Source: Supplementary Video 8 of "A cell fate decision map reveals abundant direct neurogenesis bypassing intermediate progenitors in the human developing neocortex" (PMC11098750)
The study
The authors infect slices of human iPS-cell-derived cerebral organoids and of human fetal cortex with a GFP retrovirus, film labelled progenitors for about 48 h, then fix and stain the slices for SOX2 (bRG), EOMES (intermediate progenitors) and NEUN (neurons) to find the fate of each daughter cell.

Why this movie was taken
It is one of three organoid examples used in mapping bRG division modes; the caption says only that a bRG cell divides. The exact organoid age and matching figure panel are not stated. No drug treatment is mentioned. Single grey-scale panel: white is GFP filling infected cells; the fate stains are not in the movie. Spinning-disk, 20x, maximum projection of an 80-100 µm stack. Printed clock runs 17:00 to 44:00, read as h:min, about 15 min per frame (inferred). Scale bar 20 µm. Other GFP-labelled cells may enter the field.

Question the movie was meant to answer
How does the labelled progenitor behave over the recording, and what are the shapes, positions and movements of the cells it gives rise to?

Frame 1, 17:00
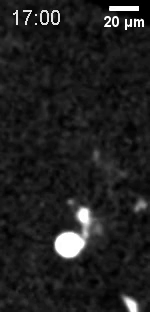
Basal radial glia are neural stem cells that have left the ventricular surface and divide deeper in the developing human cortex, here in an organoid slice. They typically keep a long basal process, an apical one, or both, which carry signals and guide the soma. In earlier work, bRG cells often jump along the process just before dividing (mitotic somal translocation), then round up. Each division can yield more bRG, intermediate progenitors or neurons, so this film tests how the daughters' shape and movement relate to fate. GFP fills the cytoplasm of infected cells and so reports shape, not identity.

The progenitor now has a compact, nearly spherical soma about 20 µm across, with a short, thin process leaving one side and swelling into a bright bulge roughly 20 µm away. Rounding of this kind suggests the cell is in or near mitosis, with cytoplasm still held in a retained process; in a mitotic human radial glial cell filmed in other work, the kept process thinned until only its varicosities showed (PMC5290330). The saturated GFP hides any chromosomes or furrow, so a rounded interphase or stressed cell remains possible, and the bulge could be a small neighbouring cell. Faint patches farther along might be thin stretches of the process. No division is visible yet. Another labelled cell lies at the field's edge, with no visible link.

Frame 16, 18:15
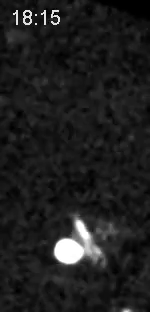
The progenitor has not divided; it stays rounded, about 20 µm across, while the structure beside it remodels. Over 75 minutes the bulge loses its compact shape: by 17:30 its GFP-filled cytoplasm runs more evenly along a thicker stalk, and by 18:15 it is a slim rod slanting past the soma. A faint, ragged fan spreads from the same flank, around the root of the process, and is broadest near 17:45.

That fan resembles the actin-driven protrusions cells use to explore their surroundings, so the progenitor is probably reshaping and branching its process. Equally, the rod could be a small separate cell crawling against the soma, since it now seems to touch it only at the soma's tapered corner. Either way, a fixed mitotic varicosity is less likely than I suggested.

Rounding this long fits a slow mitosis but also a rounded non-dividing cell. The distant faint patches have gone, weakening their reading as a long process. The soma's shift of roughly 5 µm may be tissue drift, as the neighbouring cell moves the same way.

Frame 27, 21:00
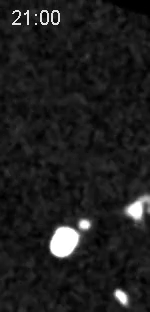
The progenitor withdraws or loses its side protrusions over these hours, and only at the end does its soma change shape. The ragged fan shrinks to a small spot by 20:00 and is not visible by 20:30, while the rod shortens steadily through a teardrop to a bead about 8 µm across. This suggests retraction, with cytoplasm collecting into the remnant. By 21:00 a dark gap separates bead from soma, so it may be a varicosity on a thread too thin to see, a shed fragment, or a small separate cell.

The soma stays round until 20:30, then becomes oval at 21:00, its long axis pointing roughly toward the bead. That could be anaphase elongation, but no furrow or second cell shows; more than three hours of rounding makes continuous mitosis less likely.

A thin fibre reaches the bead by 20:30 and is gone at 21:00, when another labelled cell occupies its outer course. It was probably that migrating cell's process, though a transient progenitor process remains possible.

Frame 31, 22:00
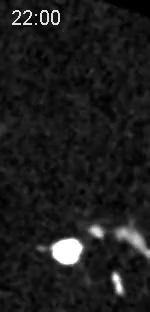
The progenitor most likely divides here: by 21:15 its oval soma pinches on both flanks into two lobes, as a cytokinetic furrow would do when an actomyosin ring tightens between separating chromosome sets. So the elongation at 21:00 was probably anaphase, and I was too quick to doubt mitosis. The cleavage axis points roughly toward the bead.

The daughters do not move apart. The notches are shallower at 21:30, and by 21:45 the pair forms one compact mass, which at 22:00 extends a short, faint process on the side away from the bead. The daughters may be pressed together or have rotated to overlap in the projection; a regressed furrow cannot be excluded until two cells separate.

The bead stretches into a dimmer rod, then shortens again farther from the soma, with a faint thread toward the migrating neighbour. It is therefore probably a separate cell or part of that neighbour's process, rather than the progenitor's.

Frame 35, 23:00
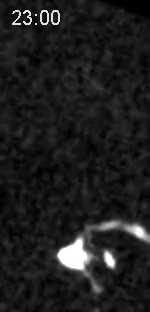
The post-mitotic mass is leaving its rounded state and putting out processes, as cells usually do once cortical tension falls and they re-attach after division. It also changes side: the process facing away from the migrating neighbour lengthens at 22:15, shrinks at 22:30 and is gone by 22:45, while faint fibres appear on the opposite side. One of these thickens by 22:45 into a short cone filled with GFP cytoplasm, and another reaches roughly 20 µm by 23:00 with a swollen, growth-cone-like tip. The smooth sphere becomes angular, but two daughters are still not resolved. The separate outgrowths could belong to two pressed-together daughters or to one multipolar cell.

The former bead joins the migrating neighbour by 22:30 and then draws out into a tapered fibre, so it was most likely a swelling in that cell's leading process. Its faint tip now bends close to the mass; contact is unproven in projection. A separate small, rod-shaped labelled body moves about 15 µm toward the mass, fastest at first.

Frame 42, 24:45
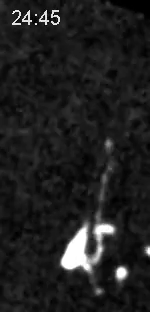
The post-mitotic mass now grows one dominant, bRG-like process. A short shaft appears beside it by 24:00. By 24:15 this is visibly continuous with a hook rooted in the soma's lower flank, and it runs past the soma opposite to the older, lower process. Its tip advances roughly 20-25 µm per frame until 24:30, then nearly stalls, with a small swelling at its end. That speed suggests microtubule-backed extension along an existing path, perhaps a neighbouring radial fibre, although GFP refilling a thin process already there could look similar.

The lower process fills with cytoplasm by 23:30, then thins again but persists, while the soma sharpens into a teardrop. Two daughters remain unresolved; the hook and the soma's own taper might belong to different cells.

The migrating neighbour pulls back by 24:15, yet the near part of its supposed leading process stays on the new shaft as a shortening side branch. I probably misassigned that part: it looks like the mass's own branch, unless it is a torn fragment or overlap in projection.

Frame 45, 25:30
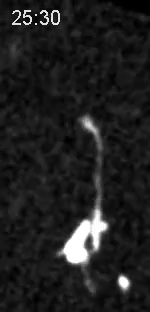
The post-mitotic pair keeps building its long process, and the first sign that two daughters may be separating appears. The tip advances roughly 10 µm per frame until 25:15, then slows and veers sideways, with a broadened end like a growth cone turning. The shaft behind it thickens and brightens as GFP-filled cytoplasm enters.

At the base, the hook fills from 25:00, while its link to the soma's lower flank thins to a faint strand by 25:30. What remains is a bright spindle on the shaft, touching the soma's upper taper. It could be a slender second daughter with its own leading process, pulling free of its sister. It seems narrow for a nucleus, though, so cytoplasm flowing into the process, or its root shifting to the taper, is equally possible.

The side branch shortens to a knob, supporting retraction. The soma bulges into a rounded lower lobe and sprouts a fine new process by 25:30, so it is still exploring; the older lower process persists faintly.

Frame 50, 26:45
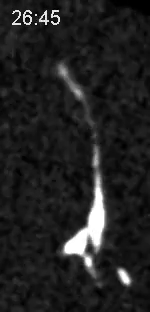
One daughter now appears to move its cell body into the long process, so the mass resolves into two bodies for the first time. The thin link at the soma's lower flank thickens from 26:15, and by 26:30 it is a broad bridge closing a ring. By 26:45 the bridge is gone, and a thick spindle with a pointed rear fills the process base, while the remaining soma is a smaller wedge. Such a sudden surge fits a nucleus being squeezed and pulled toward the leading process by actomyosin and microtubule motors, though GFP shows no nucleus. The narrower spindle at 25:30 was therefore probably just the filled process base.

The wedge keeps the lower process, now swollen near its root, so the sisters may be inheriting different shapes. They still touch, and one cell stretched between two lobes is not excluded.

The long process advances ahead of this shift, fastest around 26:15 and slowing by 26:45. The side knob is absorbed by 25:45, and the fine process seen at 25:30 lengthens, then vanishes by 26:30.

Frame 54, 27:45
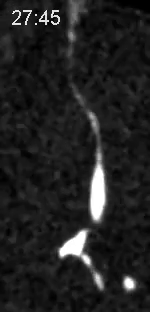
The two daughters now come apart, which makes a completed division by far the best reading and a regressed furrow unlikely. The upper daughter withdraws its pointed rear, leaving a faint tail at 27:00 and 27:15 that is gone by 27:30. The last faint link to its sister's tip then fades into a clear gap by 27:45, roughly six hours after the furrow. A bridge too thin for GFP to show could still join them.

Rear withdrawal is fast, but the cell body then only creeps forward as it streamlines into a spindle, probably through rear actomyosin contraction.

Its leading process turns and extends out of view by 27:45. A bright swelling at 27:15 appears detached, but a thin strand joins it by 27:30, with a faint fan beyond, as in a growth cone; a labelled neighbour's contribution is possible.

The lower daughter stays put, wedge-shaped, while its beaded process lengthens and fills and its opposite corner protrudes. The sisters thus differ in shape and motility, but neither has a proven fate.

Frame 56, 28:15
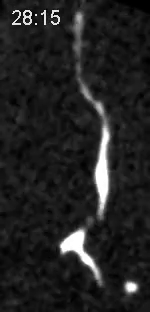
The upper daughter is probably moving its nucleus and surrounding cytoplasm forward into its leading process. The base of that process thickens by 28:00. By 28:15 the widest part of the cell has advanced while the rear stays almost where it was, drawn out into a thin trailing process. The blunt spindle becomes slender and bipolar, which fits nuclear pulling by microtubule motors with the rear still adhering, but bRG cells and migrating neurons can both look like this.

The faint spot in the gap between the sisters could be a trailing remnant or a leftover division bridge, so full separation remains unproven. The leading process fills with GFP and its swelling shifts. Its bright part ends within view at 28:15, with only a faint trace beyond, so the tip may have retracted or thinned.

The lower daughter remains in place. Cytoplasm fills its beaded process into a smooth, thicker shaft that broadens at the root, but the tip gains no length.

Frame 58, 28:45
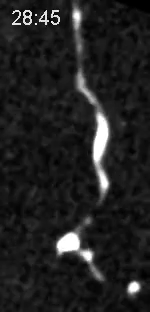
The upper daughter makes a saltatory step, the stop-and-go movement expected when motors pull the nucleus into a process that is already anchored. Its cell body jumps forward by more than half its own length by 28:30, then advances only a little by 28:45. The rear follows with a lag: a narrow neck and a small swelling form behind the body, and the tail tip retracts mostly in the first step. Nuclear position is still inferred from GFP filling, and this movement alone cannot separate a migrating neuron from a translocating bRG cell. Its leading process again reaches beyond view, with new swellings along it, so the shortening at 28:15 was probably thinning or brief retraction.

The lower daughter stays put but rounds up by 28:45, as its lower process narrows at the root, gathers cytoplasm into a bead and thins beyond. A faint thread now links this cell to the spot between the sisters, so the spot is more likely its short process tip, or a division remnant it holds, than the upper cell's tail.

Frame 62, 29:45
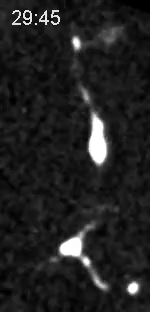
A faint beaded thread briefly spans the gap between the sisters at 29:00 and has broken up by 29:30. It could be a stretched division bridge, or the upper daughter's tail meeting its sister's process, so contact may outlast the first visible gap. The spot between the sisters was therefore part of this strand, probably the lower daughter's process.

The upper daughter stops advancing and gathers itself into a shorter, thicker cell. GFP-filled cytoplasm first spreads back into its tail at 29:00, and the thick region sits further rearward at 29:15. The neck re-forms at 29:30, then the rear knob disappears into a blunt, rounded rear by 29:45, probably through rear actomyosin contraction. The body makes no net advance, so the jump I called a saltatory step may partly have been cytoplasm or a nucleus shuttling back and forth.

Its leading process loses its far stretch from 29:30, thins, and ends in a bright bead with a faint fan to one side. This fits retraction with exploration of a new direction, though the fan could belong to a neighbour.

The lower daughter becomes multipolar: its sister-facing process lengthens, its lower process extends by 29:15, and a faint third process emerges from 29:30. Multipolarity is common in intermediate progenitors, but does not prove that fate.

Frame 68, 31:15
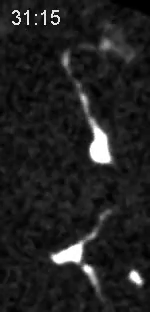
Both daughters now stay roughly in place and reshape, so this interval looks like a pause in which cytoplasm is redistributed and new directions are tested. The upper daughter's cell body shortens and rounds by 31:00, while the bead at the end of its leading process dims and the shaft becomes continuous and thicker. The bead's contents probably flow back along the process. By 31:15 the rear has turned broad and angular, perhaps starting a new attachment or protrusion. A faint arc then links the leading process to the ever-changing fan, which favours the fan being its exploring growth cone, although a neighbour is still possible.

The lower daughter stretches its soma toward where its faint third process lay. That process fades by 30:30, probably absorbed into the advancing corner. Its sister-facing process fills along a path already faintly visible, but its tip pulls back slightly after 30:30, short of the sister. The lower process straightens behind a persistent bead and narrow neck. Neither fate is resolved.

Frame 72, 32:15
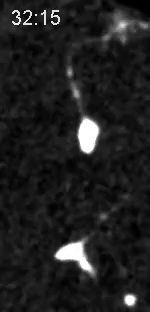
The upper daughter resumes stop-and-go migration, with its leading tip advancing before its cell body. The fan joins the leading process through an unbroken thread by 31:45 and has moved outward by 32:00, so it is most likely this cell's growth cone. At 32:15 it is brighter and branched, although a neighbour may contribute there. The bend in the process barely moves, suggesting anchorage. The rear corner I read as a possible new attachment is withdrawn by 31:45, and the rounded body then tapers forward and jumps at 32:15. Rear contraction and motor pulling on the nucleus probably act together. Both bRG translocation and neuronal migration remain possible.

The lower daughter stays in place. Its lower process lengthens slightly until 31:45, then collapses within one frame, and by 32:15 its bead has merged into a short cone on the soma, consistent with detachment and retraction. Its sister-facing process thins to a beaded thread, yet its faint tip reaches farther, so this is redistribution rather than simple withdrawal.

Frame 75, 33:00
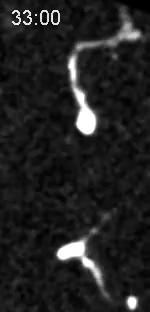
The upper daughter completes its forward step by pulling up its rear. By 32:30 the back of the cell body has moved forward more than the front and the body is rounder, as expected from rear actomyosin contraction. It then pauses at 32:45 and tapers into the process base by 33:00. GFP-filled cytoplasm progressively thickens the leading process as far as the branched tip, strengthening its reading as this cell's own growth cone. The tip does not advance: its outward branch pulls back into view by 32:45, leaving a compact fork. The cell is probably consolidating its process and choosing between branches before another step; either fate remains possible.

The lower daughter regrows its lower process along nearly the same path, from a swollen stub at 32:30 to a long taper by 33:00. The earlier collapse was therefore transient, not a lasting withdrawal. Its sister-facing process briefly fills, then becomes beaded, while its visible tip shortens. This cell is still exploring from a stationary soma.

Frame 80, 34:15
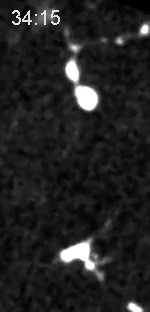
The upper daughter takes another forward step, but this time it loses most of its leading process instead of consolidating it as I suggested. From 33:15 cytoplasm gathers into a swelling just behind the bend, while the distal shaft thins to a broken, beaded thread. The swelling then holds its place, and the cell body jumps toward it at 33:45 and keeps closing until only a narrow neck remains. In migrating interneurons such a swelling carries the centrosome and precedes nuclear movement; that may apply here, but retracted cytoplasm would look similar. It grew from the process, so it is not a new division. The rounder soma could precede mitosis, or just reflect rear contraction. A knob with a faint new tip sits at the bend.

A bright compact body appears on the outward branch at 33:30 and moves away, so part of that fork may have been a neighbour's.

The stationary lower daughter steadily shortens its lower process, sprouts fine side branches near its root, and lets its sister-facing process thin again.

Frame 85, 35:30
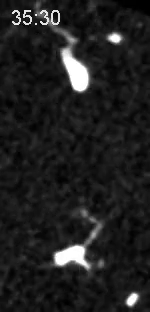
The upper daughter completes its step by drawing the cell body into the swelling ahead of it, the two-stroke pattern described for nuclear migration through a dilated leading process. The rear creeps forward from 34:45 and moves fastest at the end. The neck widens at 35:00, narrows again, then vanishes as both parts merge into one club-shaped cell by 35:30. This makes the swelling a true part of this cell and gives no support to an approaching mitosis. Rear contraction probably pushes while motors pull, but GFP cannot locate the nucleus or centrosome.

From 34:30 the cell's leading process runs beyond the bend in the new direction and out of view, so branch choice precedes the body's advance. The older outward branch is no longer clearly joined; its bright bodies shift independently, strengthening the neighbour reading.

The stationary lower daughter retracts its side branches and folds its lower bead into a short cone. Its sister-facing process refills, broadens at the tip by 35:00, then forks at 35:15 and favours a sideways branch, as a turning growth cone would.

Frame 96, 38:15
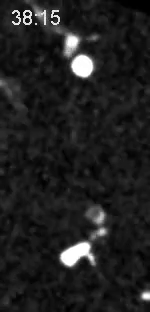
The upper daughter rounds up as if preparing to divide again, so my statement that nothing supported an approaching mitosis now looks premature. By 36:00 cytoplasm separates again into the swelling ahead, and the cell body shortens. It is nearly spherical by 37:00 and stays so for 75 minutes, its link to the swelling reduced to a thread and then lost from view. This daughter alone dims and blurs near 37:45 while its sister stays bright, so a shift toward the edge of the imaged depth may hide thin links. Rising cortical tension would explain the rounding, and retaining a swollen process fits a dividing bRG or another cycling progenitor. Without a furrow or visible chromosomes, a migratory pause or stress-induced rounding remains possible. The sphere edges toward the swelling from 37:45.

The lower daughter stays in place and unrounded, so the sisters diverge further. Its lower process extends thinly until 36:30, then collapses into beads and a short stub. Its sister-facing fork is replaced by a swelling at 37:00, which is already a hollow ring by 37:15 and keeps that form to 38:15. This could be a vacuole, a ballooned growth cone wrapping something unlabelled, or local degeneration.

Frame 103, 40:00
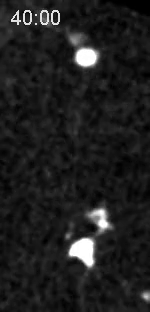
The upper daughter remains rounded, now for about three hours, so it is either held in a long mitosis or rounded for another reason; no furrow or second body appears. Its mother stayed round for at least four hours before the furrow, so duration alone does not rule out mitosis. By 39:45 to 40:00 the sphere is slightly oval, its long axis across the line to the swelling. This could be early anaphase elongation, but the change is small and starts in a blurred frame. The cell also edges closer to the swelling. The cell and swelling dim and blur together at 38:45 and again at 39:45, while the lower daughter stays bright and sharp. The upper daughter therefore probably lies near the edge of the imaged depth, and loss of its process is unproven.

The lower daughter reorganises its sister-facing process. The ring sprouts a side knob at 38:30, its stalk fills by 39:00, and by 39:30 it has opened into a hook curling back toward the soma, with a faint strand near the soma. This active remodelling favours a looping growth cone over a vacuole or degeneration. By 40:00 the hook folds into a compact tip and its stalk thins, while the lower stub merges into a now-triangular soma.

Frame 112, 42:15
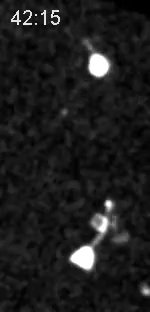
The upper daughter remains rounded, now for over five hours, and still does not divide. Its elongation peaks at 40:15, when it is about 1.3 times longer than wide, turns toward the swelling by 41:00 and relaxes by 42:30 at the latest without a furrow, so it was probably not anaphase; prolonged mitosis or another cause of rounding remains possible. After briefly touching the soma at 40:30, the swelling loses GFP, and by 42:15 a thin process is left on the cell. From 41:00 the soma backs away, trailing this process. Cytoplasm may have returned to the soma, but this cell alone still dims about once an hour, so a change in depth could contribute.

The stationary lower daughter absorbs its lower stub, becomes compact and sends out a new probe. Beyond the ring, a thread advances about 25 µm from 40:00 to 40:30, hooks over, condenses into beads at 41:30 and pulls back most of that distance, with one bead joined to the process by 42:00. It is probably a distal growth-cone branch that extended and retracted, but a neighbour's process is not excluded. The ring re-forms by 40:30 and largely persists while the stalk refills by 42:00. This makes a vacuole or wrapping around an unlabelled cell plausible again, alongside a looping growth cone.

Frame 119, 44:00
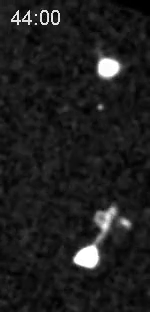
The upper daughter ends the film still rounded, now for about seven hours, without a furrow or second body. Duration alone does not favour stress over cycling: its mother was round for at least four hours before the furrow, and a bRG in another organoid film of this study stayed round for about nine hours before dividing. A slow approach to division, a stalled mitosis and non-mitotic rounding all remain possible. Its short remaining process is faint at 42:45 but visible again at 43:00 and 43:15, and the soma blurs and dims at 43:30, then recovers by 44:00. These changes repeat about hourly in this cell only, so they suggest a change in depth rather than GFP loss, and complete retraction is unproven. The soma also moves about 7 µm sideways, beyond the smaller shift of its sister. The slight oval shape at the end is not a division.

The lower daughter keeps its place and blunts its lower corner. Its ring persists until 43:45, then looks dimmer and less open as the process fills past it toward the former distal bead. The ring is therefore probably a side loop on a continuing process, making a vacuole less likely. A changeable body beside it briefly forms a straight arm touching the ring at 43:15, so it may be a branch, though a neighbour is possible.

The sisters clearly differ in motility and shape, but only the later SOX2, EOMES and NEUN staining can assign their fates.

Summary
The mother cell, a GFP-filled progenitor identified as bRG by the source, is already round at 17:00, as expected for a cell in or near mitosis. It probably divides at 21:00-21:15, when the soma elongates and pinches into two lobes. The daughters stay pressed together, put out processes from 22:00, resolve into two bodies at 26:45 and show a gap at 27:45, which a thin beaded thread briefly spans again at 29:00.

They then behave differently. The upper daughter sends out a long leading process and follows it in stop-and-go steps (28:30, 32:15, 33:45-35:30). The process chooses a direction first, then cytoplasm and probably the nucleus move forward while the rear contracts. GFP shows only shape, so these forces are inferred. The lower daughter stays almost in place, repeatedly extending, branching and withdrawing short processes, and builds a ring-like structure on one of them.

From about 37:00 the upper daughter rounds up and most of its process fades from view. It dims and blurs about once an hour while its sister does not, so it probably lies near the edge of the imaged depth and the process may not be lost. It remains undivided at 44:00, about 130 µm from its sister in projection.

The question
The movie answers this partly. It shows shape, position and movement well: a round progenitor (17:00), a probable furrow (21:15), and one pair of daughters that separate late (26:45-27:45, with a last thread at 29:00). The upper daughter becomes elongated and migrates (28:45, 34:15), then ends round (44:00). The lower one remains near the division site with changing short processes (28:45, 34:15, 44:00). Division is well supported by the two separate cells, but its exact time is less certain because saturated GFP hides chromosomes and the lobes merge again. No somal jump before division is seen, since the cell is already round at the start. Shape cannot assign bRG, intermediate progenitor or neuronal fate.

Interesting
1. The sisters stay in contact for about six hours after the furrow, and a faint thread spans them once more at 29:00. A lasting bridge or adhesion might let them exchange signals while fate is being set. The delay is fairly certain; a bridge is a guess, since the thread could be two processes meeting. A midbody marker with membrane label, or photoactivated GFP in one sister, would test it.

2. The upper daughter's body closes on and merges with a swelling ahead of it (33:15-35:30), though the two separate again by 36:00. This resembles two-stroke nuclear migration; a review describes such dilations, which hold the centrosome, as particular to migrating neurons (PMC5532600). I am fairly sure of the shape sequence, but not that the nucleus or centrosome takes part, and it does not prove a neuronal fate. Nuclear and centrosome reporters, with myosin II or dynein inhibition, would test this.

3. The same daughter rounds for about seven hours without dividing. This could be a slow approach to division, a stalled mitosis, or stress from culture or imaging. Its mother was round for at least four hours before dividing, and a bRG in another organoid film of this study for about nine, so I do not lean either way. A histone reporter, phospho-histone H3 and caspase-3 staining, and reduced-light controls would separate these.

